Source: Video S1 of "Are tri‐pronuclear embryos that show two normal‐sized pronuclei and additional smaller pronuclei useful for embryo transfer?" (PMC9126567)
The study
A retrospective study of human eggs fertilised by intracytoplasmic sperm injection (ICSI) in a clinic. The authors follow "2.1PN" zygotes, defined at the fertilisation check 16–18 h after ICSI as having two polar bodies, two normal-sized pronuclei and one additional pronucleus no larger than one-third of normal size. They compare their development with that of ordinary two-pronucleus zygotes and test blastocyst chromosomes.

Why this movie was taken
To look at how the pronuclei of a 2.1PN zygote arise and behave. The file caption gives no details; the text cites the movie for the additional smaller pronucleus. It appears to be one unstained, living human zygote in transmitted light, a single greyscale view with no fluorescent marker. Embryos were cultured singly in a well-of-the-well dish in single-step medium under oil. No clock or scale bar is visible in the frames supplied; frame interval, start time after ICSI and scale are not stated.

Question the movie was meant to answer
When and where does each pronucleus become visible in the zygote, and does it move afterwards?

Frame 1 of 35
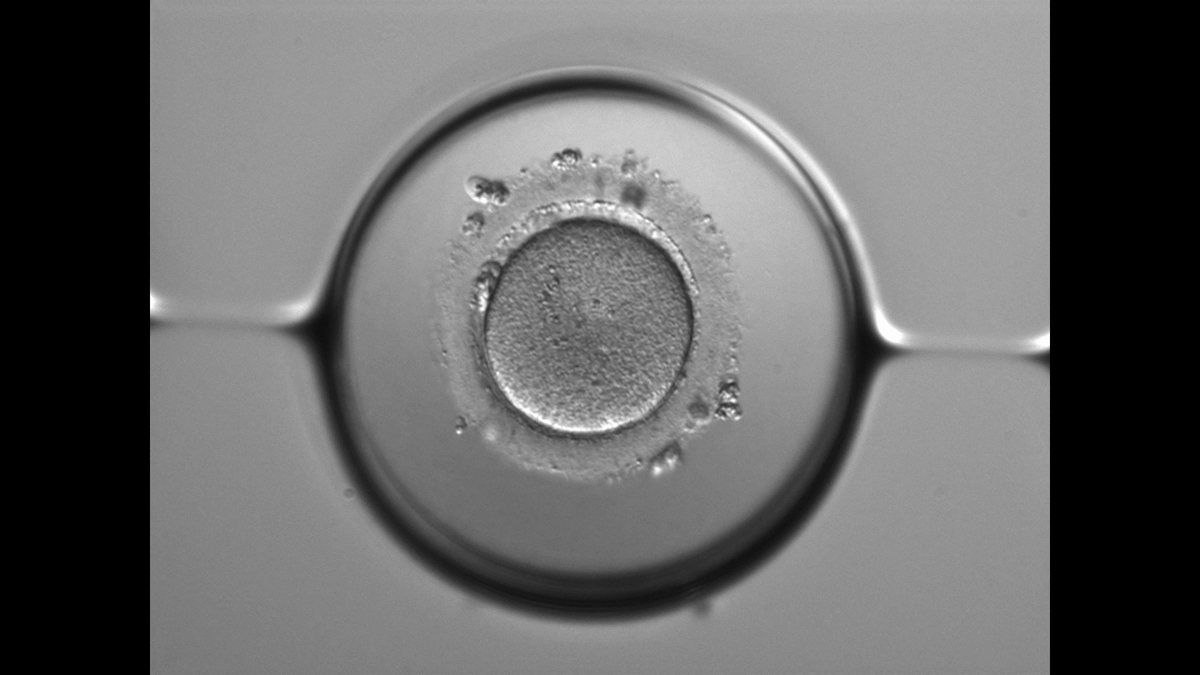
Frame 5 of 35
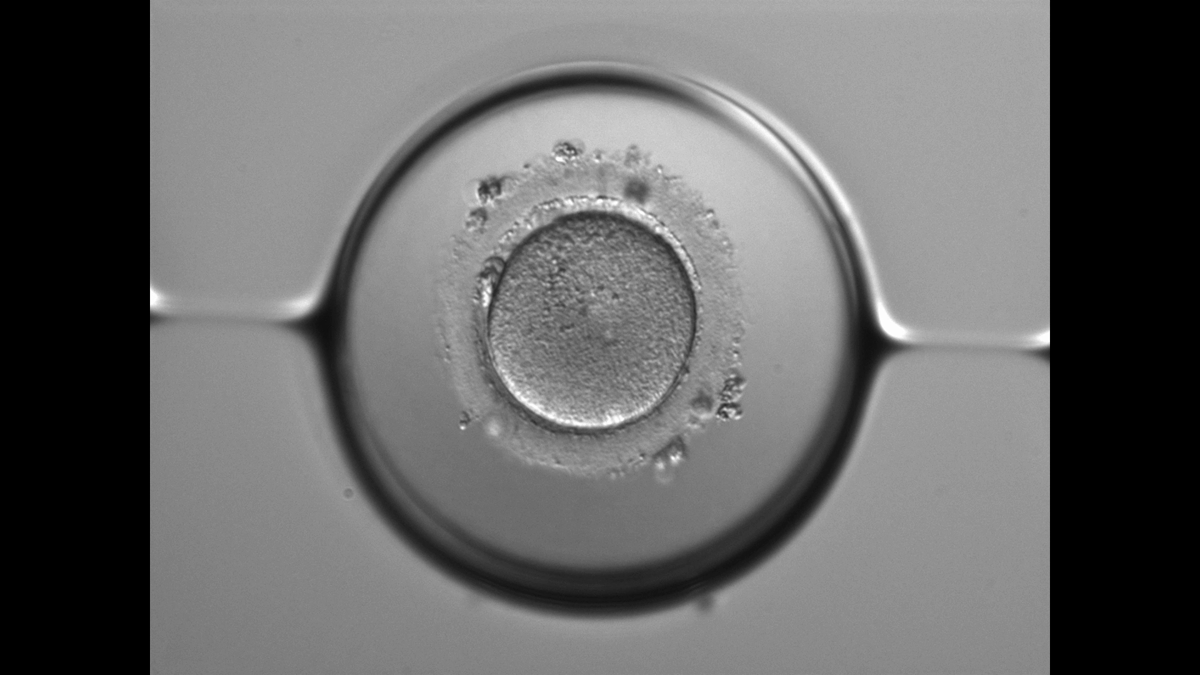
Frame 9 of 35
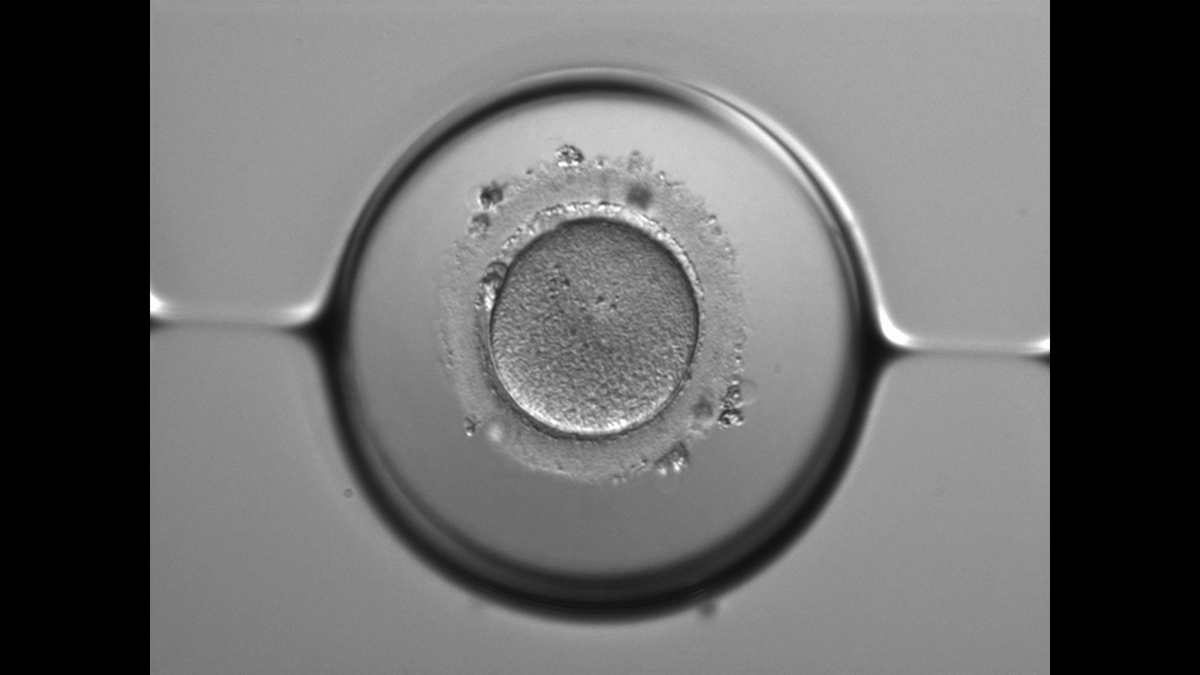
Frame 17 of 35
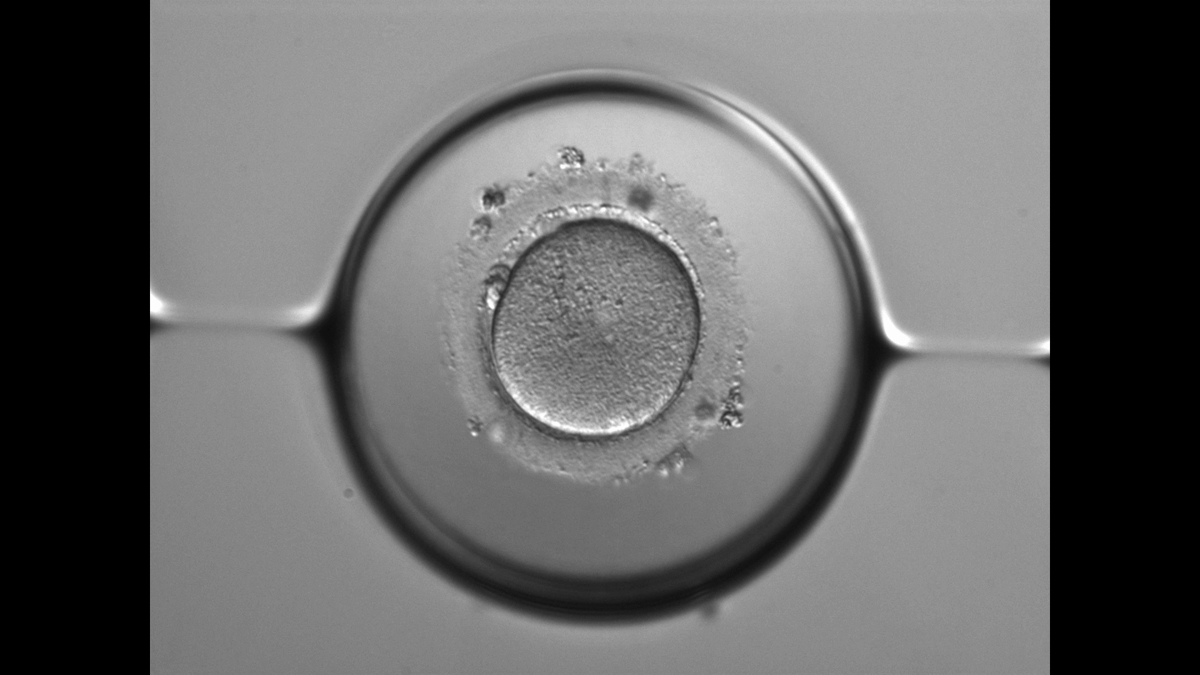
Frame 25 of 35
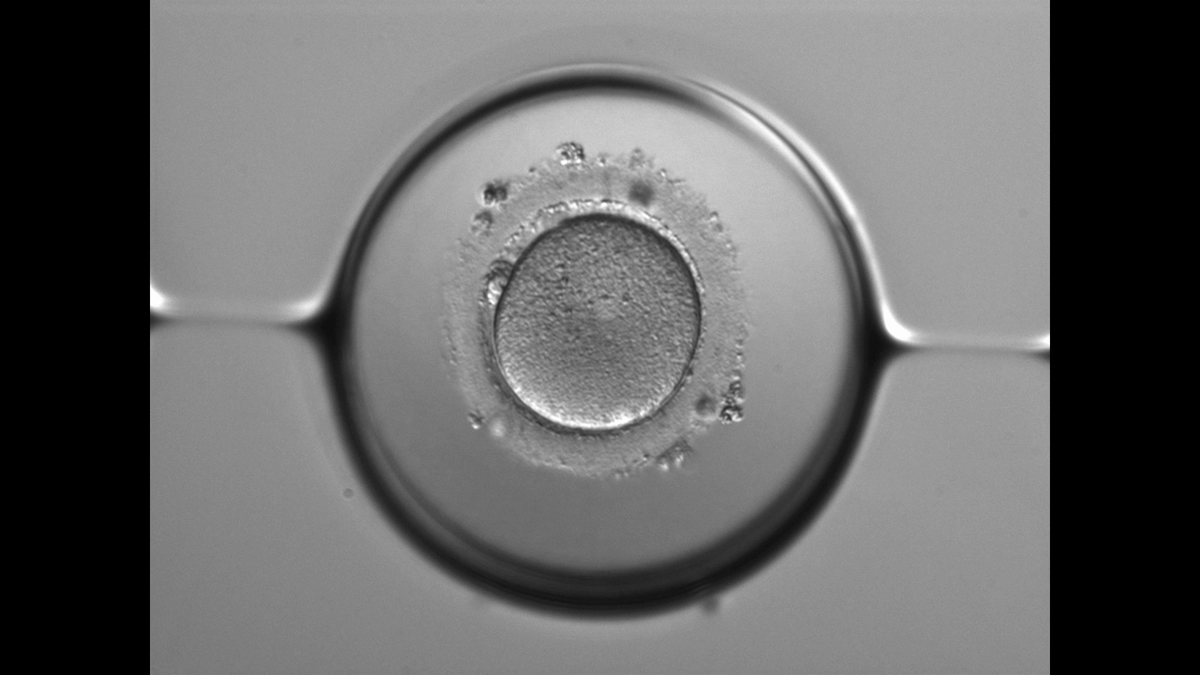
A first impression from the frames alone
The second pronucleus grows from a near-central clearing that predates the apparent second polar body, which conflicts with calling it maternal. Seen: a small pale patch with a few granules stays near the egg centre through frame 25, before the pale perivitelline body appears at frame 26. The patch widens by frame 28, and the second large pronucleus arises in this region by frame 31. Known: maternal chromosomes sit on a cortical spindle until meiosis II ends, so a central clearing present before extrusion is not where they are expected. Inference: if the patch really is the precursor, the second pronucleus could be paternal even though it ends nearer the polar bodies. The first, more eccentric pronucleus could then be maternal. This weakens the position-based maternal assignment of both the second pronucleus and the small one. The link between early patch and later nucleus is by position only.

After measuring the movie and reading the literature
Pale egg patch does not reveal pronucleus parentage
In one injected human egg a small pale patch near the middle is there before the second polar body appears, but it cannot be followed into either large nucleus, so it does not show that the nucleus labelled maternal came from the sperm.

The decisive test cannot be passed: in this single zygote the pale patch cannot be followed into either nucleus. Between frames 25 and 30 the cytoplasmic texture near it matches no better than unrelated cytoplasm (within 0.01 at best), although the same method works before and after.

After sperm injection a human egg expels a second polar body from its edge. The maternal nucleus is expected beneath that body, and the sperm nucleus wherever the sperm was placed (established knowledge). The first reader took a pale patch near the centre as the precursor of the nucleus the authors call female and suggested that nucleus could be paternal.

The patch itself is real. Frames 1-25 hold seven distinct images, and in 7 of 7 it ranks first to fifth among about 855 positions in the egg for local brightness. It precedes the new body in the perivitelline space at frame 26.

Its fate is open. At frame 28 there are three pale spots: the patch, one facing the polar body and one where the right nucleus then appears. The polar-body-side spot is only slightly above background, and a peak beside the patch at frame 5 was as strong. Both large nuclei are visible by frame 29. From frames 29 to 32 the patch site lies 24-31 pixels from the brightest part of the left nucleus and 21-26 pixels from the centre of the right one, in the cleft between them. Position therefore does not single out the left nucleus.

Some measurements favour the first reader. The patch shifts 7-12 pixels up and left by frames 26-27, towards the later left nucleus, and the left bright lobe is slightly nearer than the right one at frames 29-30. The site's dimming at frames 30-31 also occurs at frame 27, so it is not proof that the patch stayed behind. Before frame 26 granules and patch did not move together (r = 0.04 over six steps, noisy), so they may lie at different depths.

What the patch is remains untested. Its size fits a smooth-ER cluster or a sperm site, by inference only. Even a proven link to the left nucleus would not make that nucleus paternal.

The source text, read in full, does not discuss the patch. Figure 1, apparently the same zygote, shows it unlabelled and marks the polar-body-side nucleus female. That positional labels can be uncertain is already published: 58 of 304 small pronuclei were classed as of unknown origin. What is left is one patch of unknown nature in one egg.

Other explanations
1. The patch becomes the left nucleus and that nucleus is paternal (first reader): about 10%. For: proximity and the up-left shift at frames 26-27. Against: not traceable, no preference for the left nucleus, separate spot on the polar-body side. Even if the patch became that nucleus, paternity would not follow: a clearing is not sperm chromatin and a female nucleus could migrate to it.
2. Patch becomes or merges with the left nucleus, which is maternal: about 15%. Same position evidence; not excluded.
3. Patch is the sperm or sperm-aster site, so belongs to the right (male) nucleus or is their meeting point: about 20%, overlapping the best reading. For: lies between both; central sperm give central male nuclei in macaque (PMC6814755). Against: no sperm head or radial wave resolved.
4. Smooth-ER cluster or other inclusion: about 30%, overlapping the best reading. For: pale, 11-12 um on an assumed scale, published 10-18 um (PMC8695965). Against: soft edge, granules over it, not noted by the authors, no marker.
5. Optical effect or another depth: about 15%. For: in 6 steps before frame 26 granules moved -14 to +7 px vertically while the patch moved -0.8 to +1.5 px, r = 0.04 (two granule steps are at or unlike earlier estimates, so noisy). Against: compact and 21 px off the oocyte centre.
6. Noise: rejected by rank 1-5 of about 855 in 7 of 7 images.

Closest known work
Nearest, PMC11224203 (opened by passages): time-lapse of 304 2.1PN zygotes; large nucleus from near the second polar body = female, from near the centre = male, both from the same position = unknown; small nucleus female-derived 243/304, male 3/304, unknown 58/304 (19.1%). Same: position-based parentage and its ambiguity. Left as new: only the description of one patch before the polar body in one zygote, without a demonstrated fate.
PMC10000260 (opened by passages): parent assigned by polar-body distance, order, size; 14% hard because equidistant. No early patch in the passages read.
PMC8620661 (opened by passages): initial male pronucleus can be central; cytoplasmic wave from the male site. Later events than this patch.
PMC6814755 (opened by passages): macaque, central sperm gives a central male nucleus and the female migrates to it. Sperm position known there, not here.
PMC8695965 and PMC6780026 (opened by passages): smooth-ER clusters, clear discs 10-18 um or over 10 um in human oocytes. Similar size, identity here unproven.

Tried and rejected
Texture tracking through frames 25-30: failed against its own null, while positive controls passed; an earlier weak version suggested an 11-px drift and is not relied on. Dimming of the patch site as proof that it stayed behind: rejected, since it also dims at frame 27. Polar-body-side spot as proof of an incoming nucleus: weakened by a 25.1 peak in frame 5. Kymograph from polar body to patch: no continuous incoming track. Lens test by offset from oocyte centre: undecided because the egg hardly moves. Positive control for peaks: both visible nuclei recovered at frames 29-31. Script a check gave no output and was rerun as 15-16. Cannot be run here: depth, sperm placement, parent-specific marks, replication. Literature searches returned no paper using a pre-polar-body patch for parentage in titles and abstracts; open papers only.

